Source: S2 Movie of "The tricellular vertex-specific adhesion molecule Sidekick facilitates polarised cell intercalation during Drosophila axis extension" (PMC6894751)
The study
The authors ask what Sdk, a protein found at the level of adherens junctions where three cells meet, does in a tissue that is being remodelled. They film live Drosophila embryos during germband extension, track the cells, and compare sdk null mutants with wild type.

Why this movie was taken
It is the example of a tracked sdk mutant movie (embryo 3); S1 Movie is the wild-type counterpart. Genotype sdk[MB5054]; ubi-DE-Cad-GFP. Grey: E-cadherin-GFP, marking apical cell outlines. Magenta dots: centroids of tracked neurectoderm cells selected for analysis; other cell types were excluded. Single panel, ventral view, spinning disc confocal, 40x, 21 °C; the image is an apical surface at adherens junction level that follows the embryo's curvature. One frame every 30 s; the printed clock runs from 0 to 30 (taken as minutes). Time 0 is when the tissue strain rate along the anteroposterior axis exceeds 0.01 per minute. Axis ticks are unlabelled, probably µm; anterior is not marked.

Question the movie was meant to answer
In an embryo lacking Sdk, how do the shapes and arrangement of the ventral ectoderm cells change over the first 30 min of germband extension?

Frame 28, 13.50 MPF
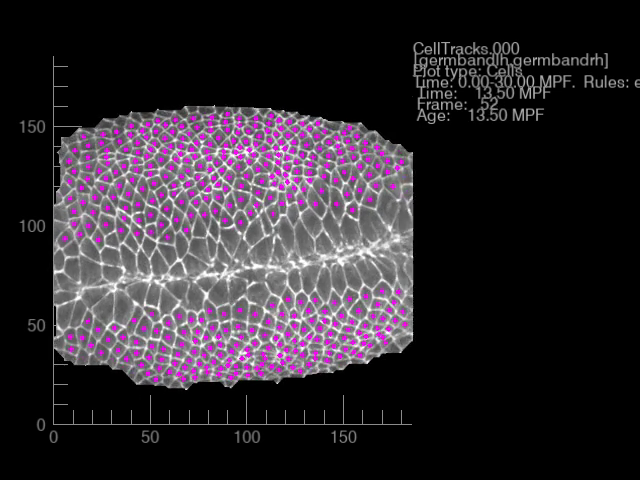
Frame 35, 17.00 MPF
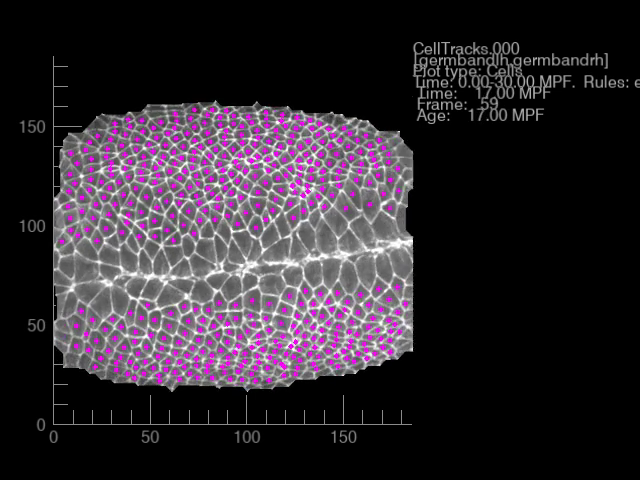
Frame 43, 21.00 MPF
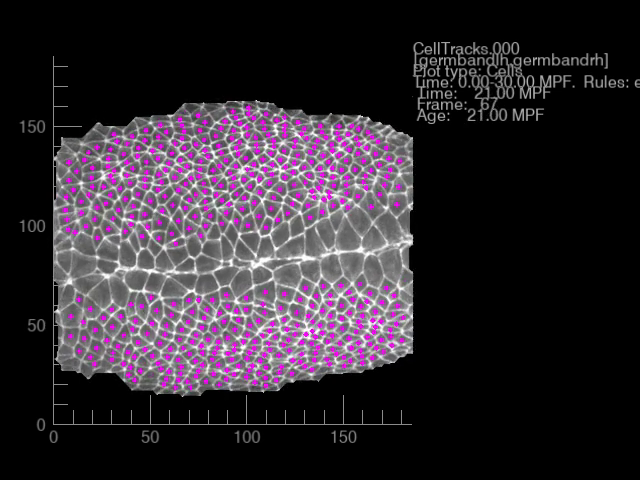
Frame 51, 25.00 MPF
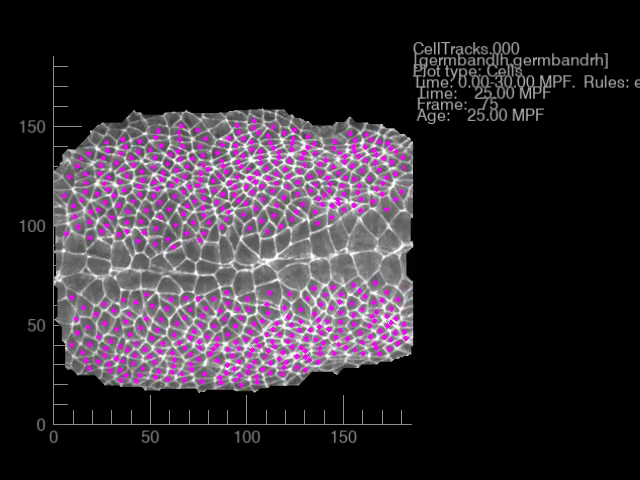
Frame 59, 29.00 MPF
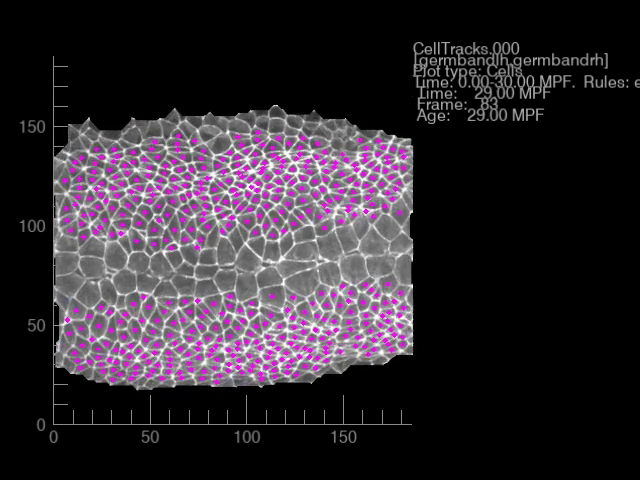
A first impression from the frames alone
Neurectoderm keeps near-normal extension while its cells end elongated along the body axis without Sdk. Seen: the tracked tissue keeps extending and narrowing, but by my earlier measurements the average cell goes from about 0.7 to 1.1 times as long along the axis as across it, and stays there after axial flow has slowed. The wild-type companion ends near 0.95. Known: posterior midgut pull stretches germband cells and intercalation normally dissipates the stretch. Inference: without Sdk at vertices, junction exchange may dissipate stretch more slowly, so shape change substitutes for rearrangement and total extension hides the defect. The persistence after the pull wanes is the interesting part. The difference is small and comes from one embryo per genotype.

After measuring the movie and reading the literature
Cells end stretched along body without Sidekick
In one filmed fly embryo lacking the vertex protein Sidekick the belly tissue lengthens about as much as in one normal embryo, but its cells end on average slightly stretched along the body, which is a main result of the source paper.

Two needed tests cannot be run from this movie: removing the midgut pull in sdk embryos, and correcting cell shapes for depth. Cause is therefore untested here, and the absolute elongation is a projected value.

During germband extension the ventral ectoderm lengthens by two routes: cells swap neighbours, and cells change shape. The first reader saw the sdk tissue lengthen about as usual while its cells finish longer along the axis than across it.

The pixels support this for the average cell. Both embryos start with cells elongated across the axis (AP/DV 0.66). In the mutant the ratio passes 1 near 16 min, reaches 1.09 at 21-25 min and is 1.06 at 30 min; wild type reaches 0.99 and ends at 0.93. At 30 min 192 of 344 mutant cells are AP-longer against 157 of 373 wild-type cells. Rotating the axes to the midline barely changes this. Matched for position, the mutant exceeds wild type in 8 of 9 bins at 30 min, but only 4 of 9 at 16 min, so the clear difference is late. Mutant cells nearest the midline are not AP-long, and a crude curvature correction takes both embryos below 1. The difference is firmer than the number, and rests on one embryo per genotype.

Total extension from 2.5 to 30 min is similar (about 0.79 against 0.75), but the mutant is slower early and faster later. Axial strain rate has fallen to about 0.015 per minute by the end, so the elongation outlasts fast extension, with slight easing.

The best explanation is the paper's own. Intercalation and productive swaps are reduced and shape change partly compensates; successful swaps resolve in 5 rather than 4 min, and apical gaps persist, most at rosette centres. The midgut is the known source of axial stretch in wild type; its part in the mutant overshoot is inferred. Two parts of the reading need trimming. Extension does not wholly hide the defect, because five-embryo average strain rate is significantly reduced early. And delayed exchange alone did not reproduce that early drop in the model; the authors added softer tissue and did not explore a changed pull.

None of this is new. The movie illustrates a data set in which Fig 4D reports this overshoot and its persistence to 30 min, with spatial maps and strain rates for every embryo. Later divisions are said to restore shape. Only the pull-removal experiment remains, and nothing measured here bears on it.

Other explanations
1. Altered tissue mechanics (lower adhesion or shear modulus), about 50% as contributor: for, the delay-only model misses the early drop and the softer model gives more distorted cells; against, never measured mechanically. 
2. Foreshortening by curvature, about 10% as main cause of the genotype difference, but it may account for the absolute value above 1 in projection: for, AP-long readings are lateral and the crude correction takes sdk to 0.95; against, WT drops further (0.80) and the matched-distance difference stays. The paper states untilting for strain rates; I found no explicit statement for the ellipse shapes. 
3. Field of view or AP position, about 7%: WT has an AP gradient (0.82, 0.97, 1.03) that sdk lacks (1.04, 1.04, 1.10); against, standardising over AP thirds keeps the difference from 21 min, and the paper has 5 embryos each. Matching does not fix unknown true AP position. 
4. Segmentation artefact, about 5%: results depended on the in-fill (a check vs 22); against, centroid-only texture agrees on the difference. 
5. Stage offset, about 5%: against, WT mean never exceeds 1 in the sampled times up to 30 min.

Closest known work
Nearest, opened: PMC6894751, the source itself. Same movie set, same observation and interpretation, 5 embryos per genotype; it reports total extension as reduced early. Nothing in the seen observation is left as new. PMC4636290 (passages opened): AP cell elongation in the wild-type germband requires endoderm invagination, and without polarised intercalation cells elongate even more in AP; no Sdk. PMC7479261 (passages opened): review of Sdk at tricellular adherens junctions. PMC6748646 (Letizia 2019): tried, not available, unread. PMC11081494: search abstract opening only, not opened.

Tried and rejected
First watershed over-split cells. A second kept only 98 of 466 sdk cells and gave 0.97 vs 0.91 at 30 min, with no sdk value above 1: it counts against the absolute overshoot, but lost compressed lateral cells and was replaced by a check. A 61-frame run returned nothing (probably timed out); a position script crashed and was redone. Bootstraps resample cells, not embryos, so their intervals do not test genotype. Intercalation strain, T1 counts and rosettes were not measured here; the published ones are used.

